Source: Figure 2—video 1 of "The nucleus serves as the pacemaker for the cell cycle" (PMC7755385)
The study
The authors put thin layers (about 200 µm) of cycling Xenopus laevis egg extract, which has no intact cells but organises itself into cell-like compartments, in 96-well plates under mineral oil. They film repeated cell cycles and ask where in the extract mitosis begins.

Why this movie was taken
It compares examples of mitosis starting in different wells. Three panels side by side each show one round well and have their own clock: left 65.0 to 105.0 min, centre 28.5 to 68.5 min, right 33.3 to 87.3 min. Red is SiR-tubulin, brighter when bound to microtubules: high in interphase, low in mitosis. Green should be NLS-mCherry, which gathers in nuclei in interphase and disperses when the nuclear envelope breaks down. The related experiments contained added demembranated sperm (a source of nuclei and centrosomes), but the additions for each panel are not stated. 5x epifluorescence; no scale bar.

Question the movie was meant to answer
In each well, where does the microtubule signal first change, how does the change spread, and is the starting place near any visible structure?

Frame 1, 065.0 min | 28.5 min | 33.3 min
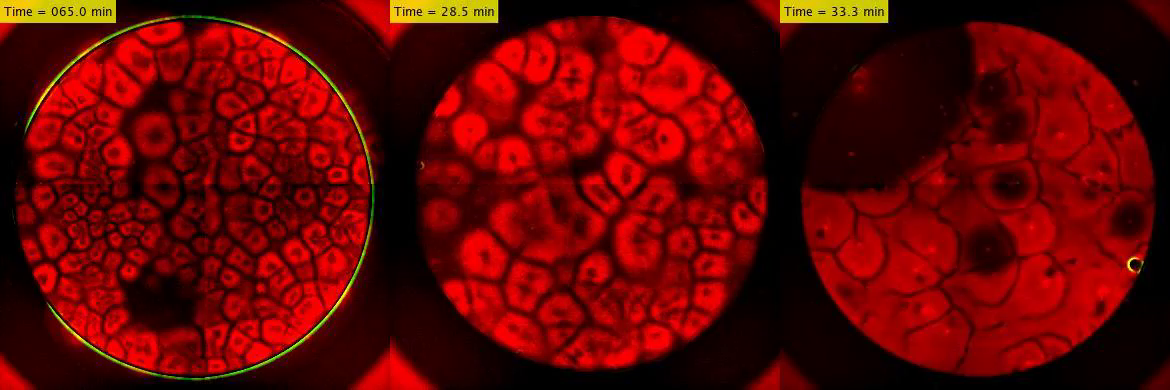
Each well holds undiluted egg cytoplasm that has sorted itself into cell-like compartments without membranes between them. In other work such compartments form from self-organised microtubule asters even without added nuclei or centrosomes, and dynein is needed to draw membranes inward rather than to form the microtubule territories (PMC12516129). The dark seams are microtubule-poor zones where neighbours meet. The cytoplasm carries its own oscillator: cyclin B builds up and activates Cdk1, which drives mitosis, then APC/C destroys the cyclin and interphase returns. Because active Cdk1 promotes its own activation through Cdc25 and Wee1, mitosis can spread as a wave. SiR-tubulin reports this indirectly, as the interphase array comes apart. The question is what sets the starting point, such as a nucleus, the well edge or a local irregularity. Rates below treat frames as evenly spaced (1.25 min left and centre, 1.67 min right), because the clocks are unevenly rounded.

The left and centre wells are largely in interphase, with strong SiR-tubulin signal filling most compartments; those on the left are generally smaller. Some have dim middles, which need not mean nuclei, since the study's well without added sperm forms them too. In the right well, several large compartments have already lost signal around a small bright point, while their rims and neighbours remain bright. This suggests local mitotic entry around a nucleus or centrosome, though one frame cannot exclude permanent voids. The large dark sector may be missing extract or already mitotic cytoplasm; small bright spots near its edge favour the latter. No NLS-mCherry-filled nuclei are evident, so nuclear state cannot be read directly.

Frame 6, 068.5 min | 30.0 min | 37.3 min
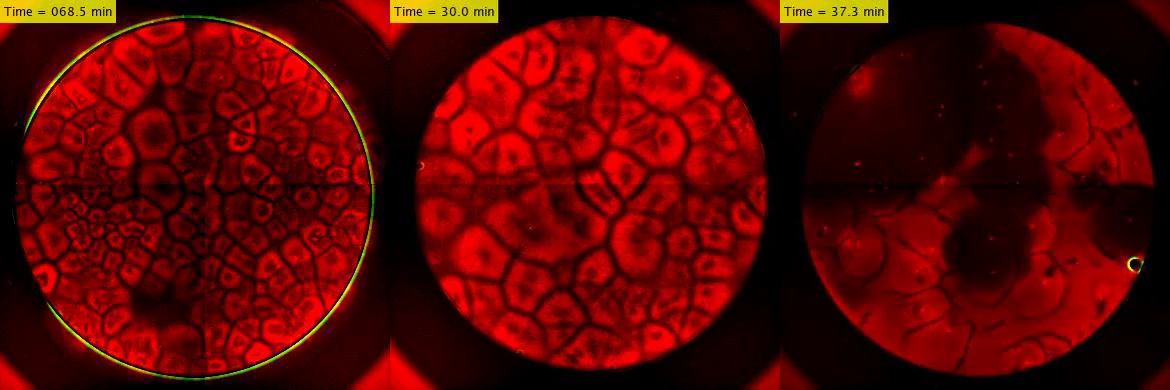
In the right well, mitosis is spreading outward from several separate centres. Each dark zone has grown from around a small bright point, consumed its compartment's microtubule-rich rim, and crossed into neighbours. The seams vanish as the front passes, and zones fuse where fronts meet, leaving a shrinking interphase strip beside the large sector. This fits active Cdk1 diffusing a short way and switching on Cdk1 next door, so compartment borders do not block it. The growth rules out permanent voids. The large sector contains similar points and merges with newly cleared cytoplasm, so it was probably already mitotic extract. A diffuse SiR-tubulin patch is brightening at its outer edge while the rest of the well is still entering mitosis, so that edge is probably the first to exit. The central points are probably nuclei, centrosomes or remnant spindle microtubules; without clear NLS-mCherry they cannot be told apart.

The centre well remains in interphase: its compartments expand until only narrow seams separate them, as expected of growing asters meeting. One large compartment between the middle and the edge holds a small NLS-mCherry point by 30.0 min, a nucleus importing the reporter. This well matches the study's sperm-supplemented recording, so sperm nuclei are expected. Left-well compartments also close up some gaps, but their SiR-tubulin signal dims modestly without a clear front.

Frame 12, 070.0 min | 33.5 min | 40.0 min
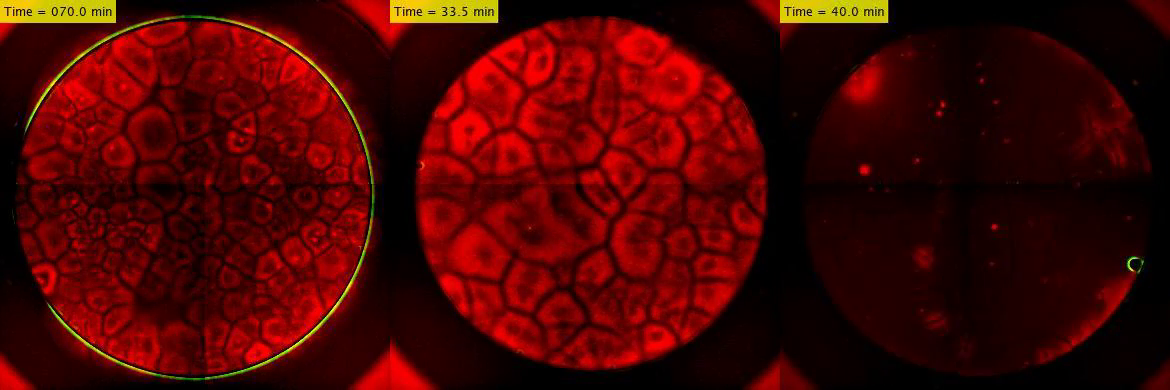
In the right well, nearly all the cytoplasm is now in mitosis. Most of the remaining SiR-tubulin array goes in a single sampling step of about 1.7 min, up to 38.3 min, and the rest by 40.0 min. Loss this fast over so much of the well suggests cytoplasm already near the Cdk1 threshold as well as fronts spreading from centres. The last interphase patches straddle compartment seams, which still run through them as dark lines, or lie along the well edge. So compartment borders and parts of the periphery switched last here, as expected if fronts advance outward from compartment centres and meet at borders. Some late compartments probably began clearing from their own interiors.

Several central points brighten once the surrounding array is gone, either as mitotic microtubules gather around centrosomes or chromatin or as asters begin to regrow. The diffuse patch at the early-cleared edge keeps brightening too.

The left well keeps dimming broadly with its seams intact, possibly approaching mitosis but without a clear front. The centre well remains in interphase, its compartments stable around the one nucleus that holds NLS-mCherry.

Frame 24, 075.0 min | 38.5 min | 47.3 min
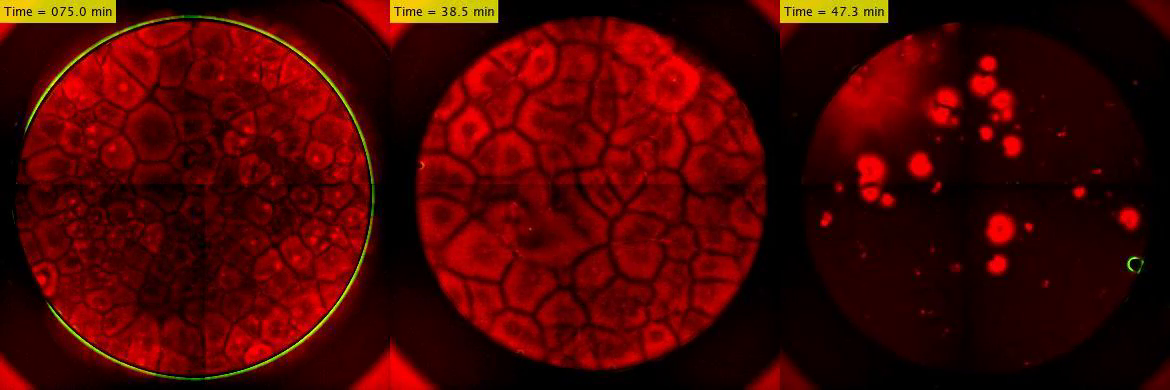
The right well is leaving mitosis: microtubule asters grow out from discrete centres, as expected once APC/C has destroyed cyclin B and Cdk1 activity falls. The points left after the array collapsed expand steadily into dense SiR-tubulin disks. The ones already brightest at 40.0 min become some of the largest, while others start minutes later, so exit is staggered between sites. The brightening at 40.0 min was therefore probably, at least in part, early aster regrowth. If this is a standard well about 6 mm across, aster radius grows steadily by roughly 30 µm/min, somewhat above the 22 µm/min measured for asters in other interphase extract (PMC5207775). Where close neighbours touch, a dark seam appears, rebuilding compartment borders from scratch. The diffuse patch at the early-cleared edge also spreads, perhaps microtubules assembling without one dominant centre.

The left well's central seams are blurring amid patchy dimming. The centre well dims modestly with its compartments largely intact. A second NLS-mCherry point now shows in a large, dim-centred compartment near its edge, so at least two nuclei are importing there. Neither well shows a front.

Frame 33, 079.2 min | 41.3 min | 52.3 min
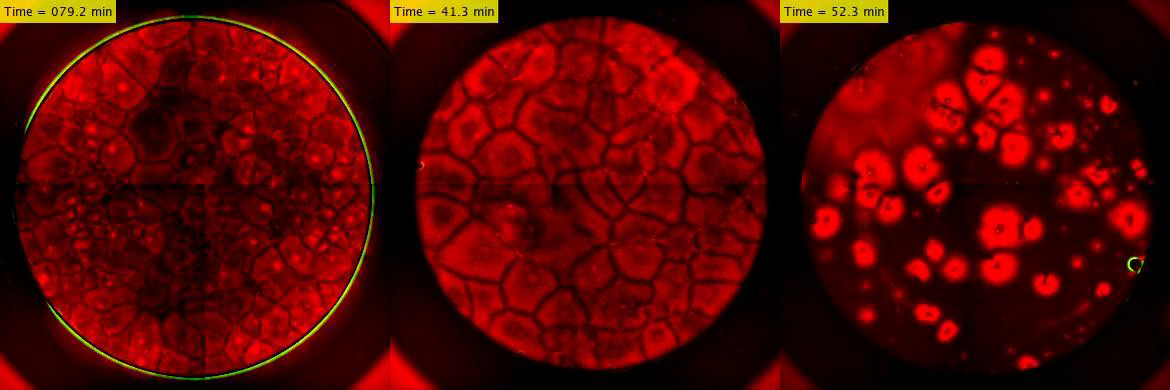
In the centre well the two visible nuclei lose NLS-mCherry, the first by 39.2 min and the one near the edge by 41.3 min, consistent with nuclear envelope breakdown and so with mitosis beginning at nuclei. Around the first, SiR-tubulin then falls from 40.0 min and is roughly halved at the nuclear site by 41.3 min; around the second it is still intact. Loss of focus is unlikely to explain two separate disappearances, one followed by local microtubule loss.

The right well continues into interphase, with both more asters and larger ones. Established asters keep extending at a similar rate (roughly 30 µm/min, if the well is about 6 mm wide), while many new ones light up across areas that were still empty at 47.3 min. Mitotic exit is therefore staggered by several minutes, probably because Cdk1 activity falls at different times or nucleating sites differ in strength. Where asters meet, they flatten against each other and keep a dark seam instead of merging. Several centres now show a dim core with a small point, perhaps a nucleus or centrosome, but NLS-mCherry is not yet visible there.

In the left well, SiR-tubulin drops around one large, dim-centred compartment and between it and the edge by 79.2 min. This is the first plausible local mitotic start there, with no NLS-mCherry nucleus detected at it.

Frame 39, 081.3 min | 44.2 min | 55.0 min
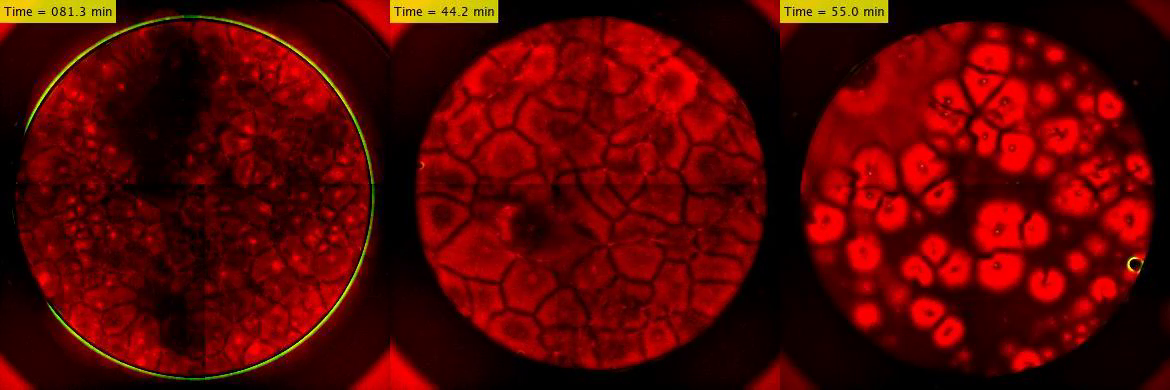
In the left well mitosis now spreads quickly from a local start. SiR-tubulin is lost first between the dim-centred compartment and the well edge, leaving a small hole by 80.0 min. By 81.3 min the hole has reached the edge and run inward across many compartments, while a second site clears at the opposite edge, partly along an image-tile join. If the well is about 6 mm wide, the boundary moves at hundreds of µm/min, well above the roughly 60 µm/min of mitotic trigger waves in other extract work (PMC11237086). The cytoplasm is therefore probably near threshold and switching by local timing differences rather than relay alone. Neither site shows an NLS-mCherry nucleus.

In the centre well a cleared zone deepens and widens around the place where the first nucleus lost its NLS-mCherry; a bright tubulin patch lies to one side of it. Around the second nuclear site SiR-tubulin is just starting to fall, about three minutes after its NLS-mCherry vanished.

In the right well asters keep extending and meeting at seams. Sharp NLS-mCherry points appear from 53.3 min in several dim cores, including a pair across one seam, so nuclei are re-forming and importing. At the well edge the diffuse patch loses microtubules again, leaving a small hole by 53.3 min that widens by 55.0 min, while asters elsewhere are still growing. This may be the next mitosis, and no NLS-mCherry nucleus is visible in it.

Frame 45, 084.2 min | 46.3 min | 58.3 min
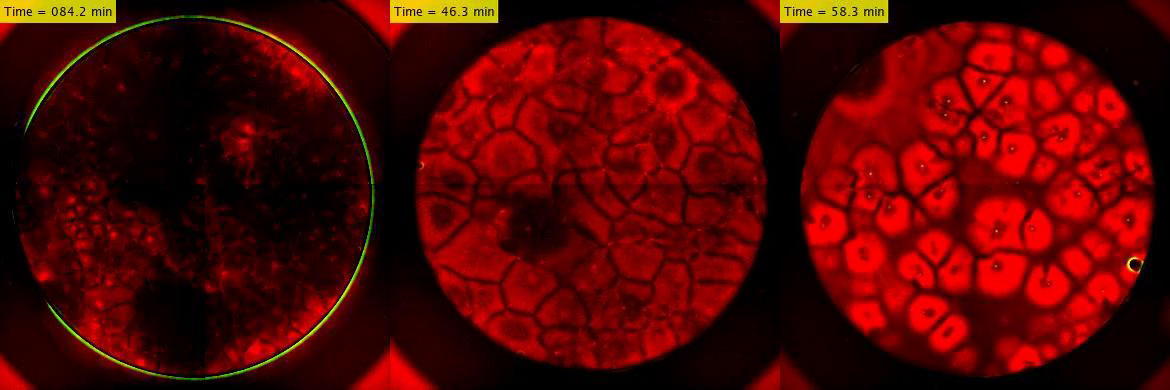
The left well passes through most of its mitotic entry: about half its area loses half its SiR-tubulin within the 2.5 min sampled here, and the loss is equally large in the last two steps. The two cleared sites enlarge, but much of the well fades at once, seams included, which supports cytoplasm already near the Cdk1 threshold rather than one relayed front. The stragglers are a few interior clusters and stretches of rim, so the edge is not uniformly early. Many small tubulin points persist in the cleared cytoplasm.

In the centre well mitosis now spreads from both nuclear sites. The zone around the first lost nucleus widens and erases seams, advancing about 80 µm/min if the well is about 6 mm wide, in the range of a Cdk1 trigger wave. The large compartment near the edge loses signal from its core by 45.0 min, leaving a ring centred where its nucleus had been, a second start.

In the right well asters fill most gaps and pack into bordered compartments. NLS-mCherry points now sit in many cores, so interphase nuclei have re-formed. Meanwhile the cleared zone at the edge has widened clearly by 57.3–58.3 min within the diffuse, aster-poor patch, with no NLS-mCherry nucleus inside.

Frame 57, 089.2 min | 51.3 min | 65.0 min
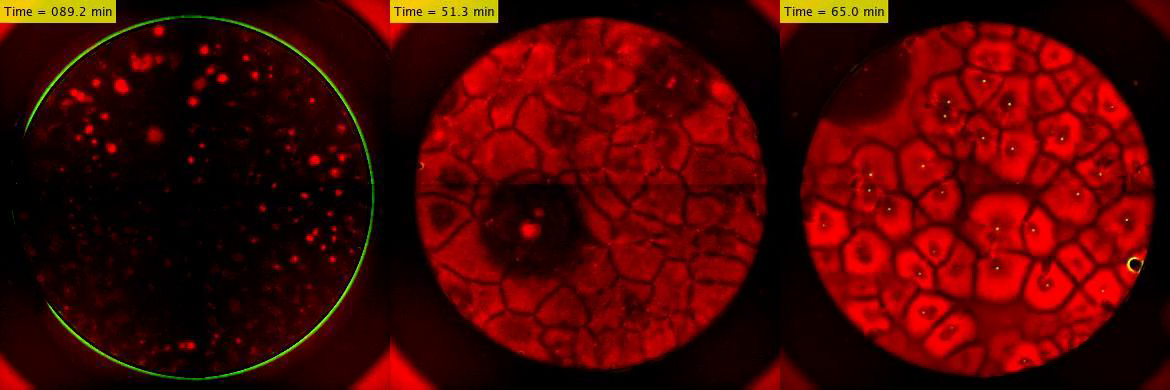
The left well finishes entering mitosis while other parts already leave it. The last interphase cluster erodes inward from its edges, then fades by 89.2 min. Compact SiR-tubulin foci appear by 88.5 min along the far periphery and brighten, probably regrowing asters after cyclin B destruction, so exit is staggered too.

In the centre well the first cleared zone widens at about 80 µm/min if the well is about 6 mm wide, crossing seams as a Cdk1 trigger wave would. A bright focus grows at its centre from 48.5 min, where the nucleus had been, and a second joins it. These are probably asters, making a mitotic exit that trails the entry front. The hollow compartment near the edge has lost its rim, and two close foci appear at its nuclear site by 51.3 min, so the second nuclear start follows the same sequence.

Right-well compartments tighten against their neighbours, and their core points sharpen in both channels, favouring continued NLS-mCherry import into nuclei. Meanwhile the cleared edge zone keeps expanding through the diffuse, aster-poor patch toward the nearest compartments. It is probably the next mitosis, spreading from a place with no visible nucleus; local retraction of the extract remains possible.

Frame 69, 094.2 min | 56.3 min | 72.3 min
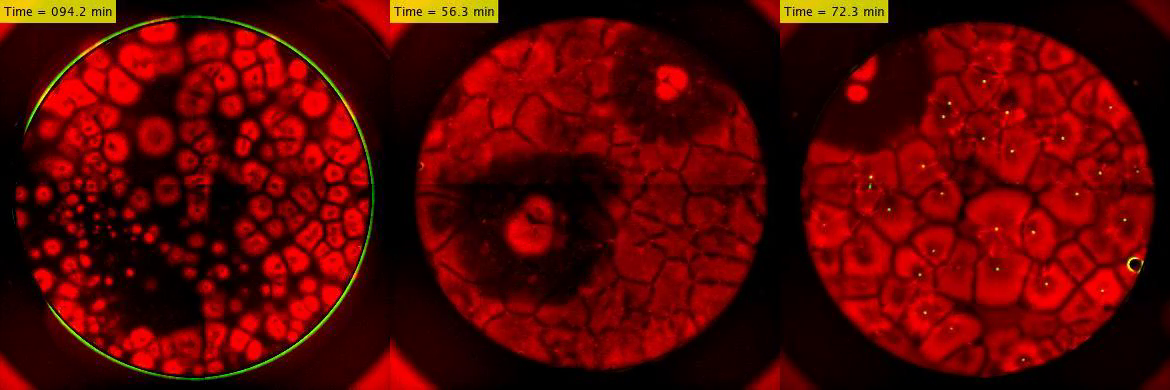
The left well is rebuilding interphase from outside to inside. Peripheral asters expand first, crowding into seam-bordered compartments by 94.2 min, while interior ones start minutes later; the lower-left interior, late to enter mitosis, still holds only small, separate asters. Many established asters gain dim cores, but none contains an NLS-mCherry point. Such cores also form in the study's well without added sperm, so they are probably a feature of the asters themselves rather than nuclei.

The centre well holds both transitions as nested rings. The main mitotic front keeps erasing compartments outward, roughly 80 µm/min if the well is about 6 mm wide, while the asters inside grow more slowly and form a seam between them. The second start, near the edge, repeats this at a similar speed with clustered asters. Mitotic exit thus follows entry locally, as expected if active Cdk1 triggers its own APC/C shutdown.

The right well's cleared edge zone widens at roughly 70–80 µm/min on the same scale and grows asters from about 68 min, so it was mitosis, not extract retraction. It began without a visible nucleus; elsewhere SiR-tubulin dims but NLS-mCherry points persist, suggesting intact nuclei still in interphase.

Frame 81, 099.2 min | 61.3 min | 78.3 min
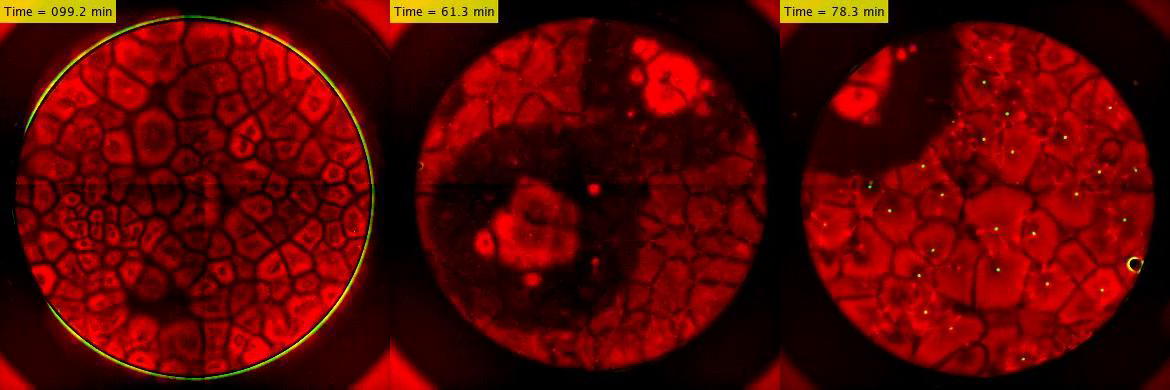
The centre well's two mitotic waves meet and fuse. The interphase strip between them erodes from both sides and is mostly gone by 60 min. Fronts merge because cytoplasm already in mitosis cannot be triggered again, leaving interphase compartments only beyond the joined zones. Behind the fronts, mitotic exit is also seeded at new sites: a lone focus appears near the well's middle by 59.2 min and expands, while small satellite asters join the older clusters. A faint NLS-mCherry point returns inside the first cluster by 61.3 min, close to where its nucleus vanished, so a nucleus is re-forming where that wave began.

In the right well the edge-born front advances steadily, perhaps 70–80 µm/min if the well is about 6 mm wide. Three nuclear points fade or disappear as it reaches them, while those ahead persist, consistent with envelope breakdown dispersing NLS-mCherry. Asters grow behind it. Ahead, compartments turn dimmer and mottled, possibly nearing mitosis themselves.

The left well completes its return to interphase: lower-left asters, many and closely spaced, meet by about 96 min as small compartments, so spacing probably sets compartment size. Compartments reappear largely where they stood before mitosis. SiR-tubulin then dims broadly, without a front.

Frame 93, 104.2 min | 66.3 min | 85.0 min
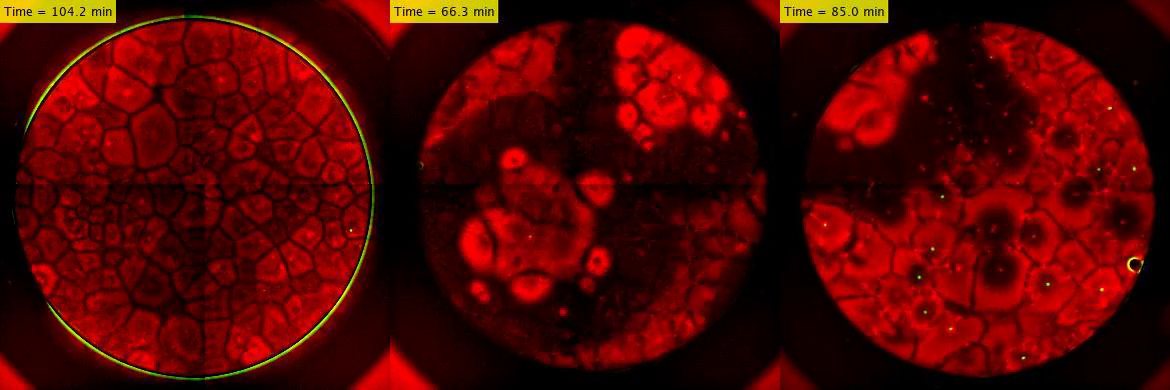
In the right well mitosis now starts at nuclei as well as arriving by the edge-born front. From 80 to 82 min, SiR-tubulin fades in halos around several nuclei well ahead of that front, and the halos spread toward still-intact compartment borders. In two large central compartments the halo is plain while the NLS-mCherry point is still present; by 83.3 min both points are gone, leaving faint tubulin points, consistent with envelope breakdown. About a dozen nuclei lose NLS-mCherry in this interval, most one sample (about 1.7 min) after the microtubules around them begin to thin. In other work nuclei act as pacemakers by concentrating cell-cycle regulators (PMC7314552), so they probably cross threshold first. Other nuclei keep both their NLS-mCherry and their microtubules, so timing varies. The edge front turns ragged as it merges with such sites in the mottled region, leaving scattered tubulin points, while asters expand behind it.

In the centre well remaining interphase compartments fade into rim strips, and asters multiply and form seams. The NLS-mCherry point in the first cluster strengthens, and one or more fainter points appear in the cluster near the edge from 65.0 min, so both starting sites regain nuclei.

The left well dims further but keeps its compartments, so it is still in interphase.

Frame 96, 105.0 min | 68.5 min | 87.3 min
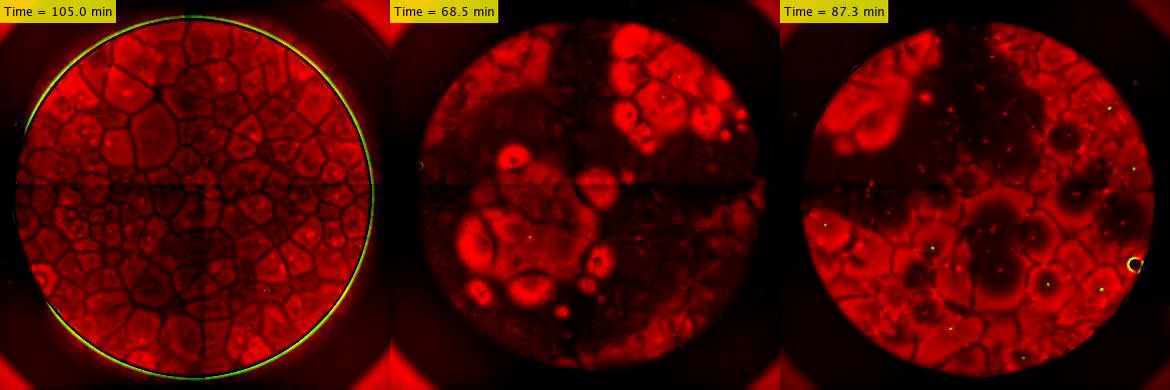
In the right well more nuclei complete mitotic entry, and their zones begin to join. The halos in two large central compartments widen by tens of µm/min (if the well is about 6 mm wide) and fuse across their shared border, as expected if active Cdk1 crosses borders. Four more NLS-mCherry points vanish within cytoplasm that had already dimmed, consistent with envelope breakdown, and at least two other nuclei still hold NLS-mCherry inside new halos. Here, then, microtubule loss usually precedes loss of nuclear import; in the centre well NLS-mCherry was lost first. Some cleared centres keep short tubulin bars, possibly spindles.

In the centre well the last interphase strips fade while asters behind them enlarge, so exit again trails entry. The left well stays in interphase.

Starting places thus differ: at nuclei and at a nucleus-free stretch of edge on the right, at two nuclei in the centre, and near the edge on the left without an identified nucleus.

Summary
Undiluted egg cytoplasm runs its own Cdk1 oscillator. Microtubule asters divide interphase cytoplasm into compartments, which break down in mitosis and are rebuilt as Cdk1 activity falls. SiR-tubulin reports this indirectly, because Cdk1 itself was not measured.

The left well entered mitosis over about 80–85 min, most of it within a few minutes and faster than a trigger wave. Asters regrew from the periphery by 88.5 min, and compartments were largely restored by about 96–98 min. In the centre well two nuclei lost NLS-mCherry at about 39–41 min, and mitosis then spread from both places at roughly 80 µm/min (if the well is about 6 mm wide). The fronts fused by about 60 min, with asters and then NLS-mCherry nuclei returning behind them; the last interphase strips were still fading at 68.5 min.

The right well was already entering mitosis at 33.3 min, finished by about 40 min, and was packed with asters by 58 min. Its second mitosis began at the edge by 53.3 min and was joined by nuclear starts at 80–82 min, still incomplete at 87.3 min. Entry fronts crossed compartment borders, and exit followed locally, as expected if Cdk1 activates its neighbours and then APC/C.

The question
In the centre well the microtubule signal changes first at two nuclei and spreads as fronts (40.0–41.3 min and 44.2–45.0 min). That well matches the study's sperm-supplemented recording. In the right well's second cycle, signal is lost first at the edge in an aster-poor zone without a visible nucleus (53.3, 58.3 min), then in halos around NLS-mCherry nuclei (80–87.3 min). Its first cycle shows compartment-centred starts without detectable NLS-mCherry, and the cleared sector began before filming. The left well starts near the edge at 79.2–81.3 min with no NLS-mCherry nucleus detected, but switching is too nearly simultaneous for a single origin. Nuclei are therefore clear, but not exclusive, starting places. This fits other work in which nuclei act as pacemakers and wider tubes favour starts at the boundary (PMC7314552), and the study's well without added sperm also shows a zone spreading from the edge. Additions to the left and right wells are unknown, and small nuclei could be missed at 5x.

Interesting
1. One stretch of edge in the right well probably cycles faster than the rest. It is already cleared at 33.3 min with a patch regrowing inside, and it clears again by 53.3 min, after roughly 20 min or less. Central sites regrow asters from about 40–43 min and clear again only at 80–83 min. This favours a local pacemaker over a simple inherited phase lead. Confidence is moderate, because the first clearing was not filmed. Test: film more cycles with a Cdk1 sensor, and remix the extract between cycles.

2. The left well's compartment layout survives mitosis: at 94–98 min it correlates with the 65.0 min layout (r about 0.5–0.6, against 0.1 or less when rotated or shifted). No NLS-mCherry nuclei are detected there, so the memory probably lies in the tubulin points that persist through mitosis or in other fixed organising centres. Confidence is moderate to high for the memory and low for its cause. Test: label centrosomes and DNA, and disperse the foci during mitosis.

3. The order of events differs between wells. In the centre, NLS-mCherry is lost before most local microtubules, by about three minutes at the second nucleus. In the right well, microtubules thin around 16 of 19 nuclei one or two samples (1.7–3.3 min) before NLS-mCherry is lost. The nucleus and cytoplasm may cross their thresholds in either order, depending on how much Cdk1 regulator the nucleus has gathered. Confidence is moderate to low, with only two nuclei in the centre and coarse sampling. Test: image a Cdk1 sensor, an envelope marker and microtubules together at higher magnification.

